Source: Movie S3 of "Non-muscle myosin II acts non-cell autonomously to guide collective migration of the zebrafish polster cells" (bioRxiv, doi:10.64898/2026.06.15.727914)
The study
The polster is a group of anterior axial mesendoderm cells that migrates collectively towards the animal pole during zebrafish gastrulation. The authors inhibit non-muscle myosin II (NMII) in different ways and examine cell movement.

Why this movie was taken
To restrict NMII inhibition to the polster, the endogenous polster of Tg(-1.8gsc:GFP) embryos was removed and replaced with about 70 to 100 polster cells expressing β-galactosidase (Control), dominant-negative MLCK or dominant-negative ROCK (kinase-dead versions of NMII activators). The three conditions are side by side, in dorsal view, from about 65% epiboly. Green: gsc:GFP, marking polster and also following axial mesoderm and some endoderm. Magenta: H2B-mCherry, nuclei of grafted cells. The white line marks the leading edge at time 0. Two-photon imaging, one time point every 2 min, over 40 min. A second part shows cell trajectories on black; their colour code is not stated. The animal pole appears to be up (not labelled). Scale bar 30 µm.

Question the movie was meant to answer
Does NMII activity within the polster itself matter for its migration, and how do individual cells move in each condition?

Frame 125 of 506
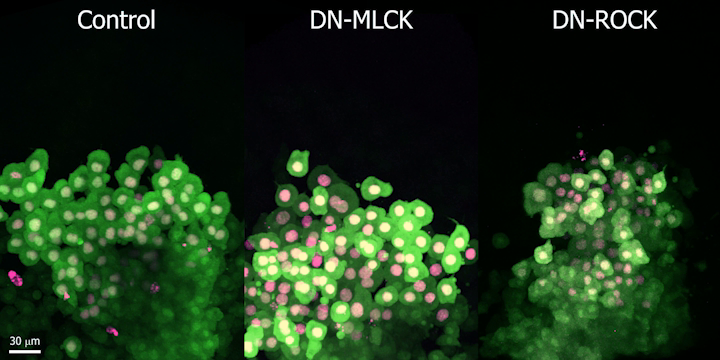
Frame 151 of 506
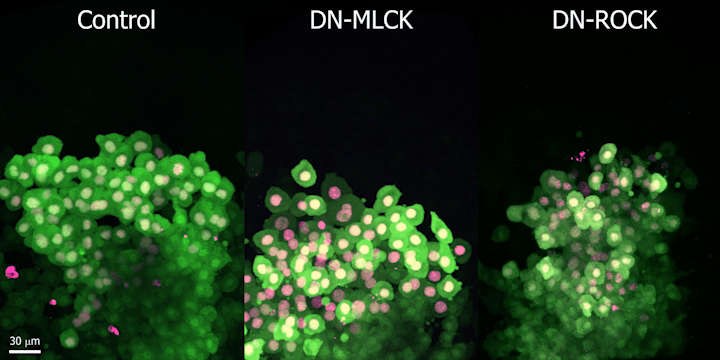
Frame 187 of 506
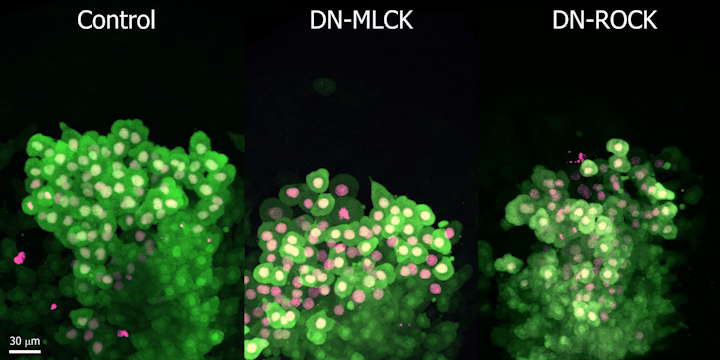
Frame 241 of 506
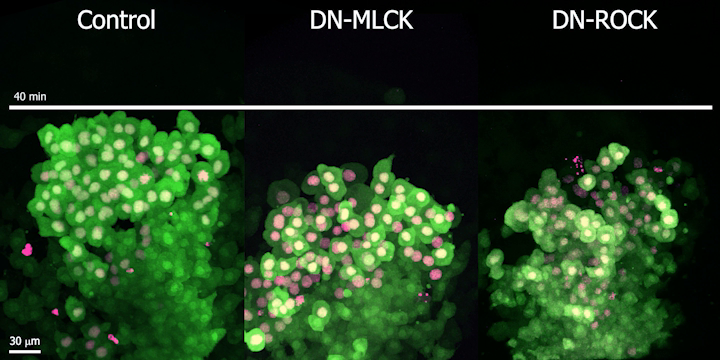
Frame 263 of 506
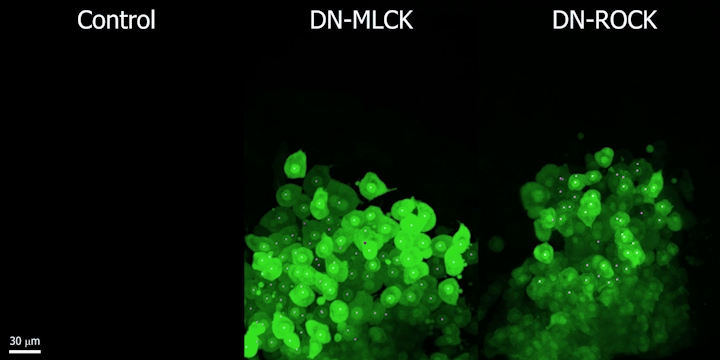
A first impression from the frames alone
Unmodified followers advance further than the inhibited polster they touch. Host axial mesoderm behind DN-MLCK moves up about 38 µm and compresses the graft from behind, while Control followers gain far less than their polster. NMII was targeted only in the grafts, so this reverses the usual relation of polster and followers. A stalled polster may be pushed by axis extension, or a softened graft may resist followers less. A more vigorous embryo or a slightly later stage could give the same result.

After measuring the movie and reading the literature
Rear half outruns front in one inhibited graft
In one zebrafish embryo, normal midline cells and the rear of a myosin-inhibited graft moved forward together and further than the graft's front, but the other inhibited graft in the movie did not show this, and some of the late forward movement may be drift of the embryo.

First, what stands against the finding. It concerns one embryo, and 1 of the 2 inhibited grafts in the movie: over the whole DN-ROCK graft there is no front-rear gradient (slope -0.02 [-0.12, 0.11], n=36 nuclei). The tests that would settle the cause, cutting the graft-host border, tracking labelled host nuclei against ectoderm, and replicate graft embryos, cannot be run from the released files. And the host does not outrun the graft cells it touches: both advance about 37-43 µm.

What remains is narrower. In the DN-MLCK embryo, host mesoderm and the rear of the graft advance together, and further than the front of the graft. Rear-half nuclei gain 25.4 µm and front-half nuclei 17.2 µm (n=54, slope +0.14 [0.06, 0.22]); in Control the order is reversed, 29.5 and 40.9 µm (n=38, slope -0.24 [-0.37, -0.08]). The gradient is clear in the middle and right thirds and not in the left third. On the right, the graft shortens from 79 to 63 µm, all by about 24 min, whereas Control lengthens from 52 to 65 µm. Control followers are slower than the DN-MLCK host, but about 1.5 to 1.7-fold at equal distance behind the graft, not several-fold; the bigger gap comes from comparing equal screen rows.

After 24 min, graft and host rise together at over 1 µm/min. The faint background limit above this graft rises at the same time, by about 12-23 px in nine assumed shapes, and background texture by about 11 px. This points to a shift or roll of the embryo, but the signal is faint and a z change could mimic it. So the late advance should not be read as pushing, nor fully discounted.

What is seen is a gradient reversal within one graft. Pushing, softness and host vigour are untested causes. A slow graft with ordinary mesoderm closing up behind it is the simplest account (0.65, with drift late on); active pushing is 0.15.

Whole-embryo inhibition gives no support in S2, 3 of 3 panels being slower at the rear; S1 is mixed and poorly segmented. Neither is a graft experiment.

The source paper plots only grafted cells and the leading edge (Fig 3; Fig S1G-H). Its Fig 3E gives positive DN-ROCK velocities while this panel moves vegetally on screen, a mismatch I cannot explain. The nearest paper I opened already suggests that notochord extension may displace the plate (PMC4339552), and in fz7 mutants the plate lies closer to the notochord (PMC6365057). New is only the live gradient reversal, in one embryo.

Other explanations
Active pushing of the stalled polster by axis extension, 0.15. For: host and the rear graft start before the front; the graft shortens. Against or missing: 1 of 2 inhibited grafts; host does not outrun adjacent graft; late movement coincides with a possible shift; cutting the border or measuring force was not done and cannot be done from the files.
Softer graft yielding to followers, 0.05. Against: DN-ROCK, also NMII-inhibited, shows no gradient (n=36).
More vigorous or later-staged host, 0.15. For: one embryo per condition; Control and DN-MLCK hosts differ only about 1.5 to 1.7-fold. Against: edge-to-margin distance is not significantly different (Fig S1G, n=3 each, p=0.08), which does not fix the stage of the shown embryo.
Uniform drift alone: does not explain a front-rear difference within the graft; a roll with foreshortening could contribute and is untested.
Display brightening or uncovering of the host: cannot be all, since nuclear tracks of grafted cells show the gradient.

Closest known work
Nearest: PMC4339552 (passages opened). Sin1 loss slows the prechordal plate, and the authors say notochord extension may displace the plate towards the animal pole. Same: the idea. Differs: not measured, no graft.
PMC6365057 (passages opened): in MZfz7a/b mutants the plate ends closer to the anterior notochord. Same: a plate defect with the notochord closer behind. Differs: whole mutant, fixed endpoint.
PMC7609436 (passages opened): in wild type the leading plate is faster than the trailing notochordal plate, as in Control here; it argues that the plate shapes its followers.
Boutillon 2022, Dev Cell: cited by the source, not found in my searches and not opened.
Left as new: only a live front-rear gradient reversal in 1 DN-MLCK graft embryo.

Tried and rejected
Same-row host comparison: exaggerates the contrast, replaced by distance behind the border. My earlier statements that DN-ROCK is the opposite and that host outruns the adjacent graft: withdrawn after whole-graft slopes and band comparison. Template tracking: agrees in direction but keeps few points (DN-MLCK 3 of 6 host, 3 of 14 graft; DN-ROCK 2 of 17 in all), so it is weak. Debris as a drift marker: a Control fragment shifts about 7 px; none persists in DN-MLCK. Step correlations between regions: not decisive. Authors' coloured tracks: few isolated, sign only. Steepest-gradient background limit: noisy, replaced by shape fits. S1 leading-edge segmentation: poor.

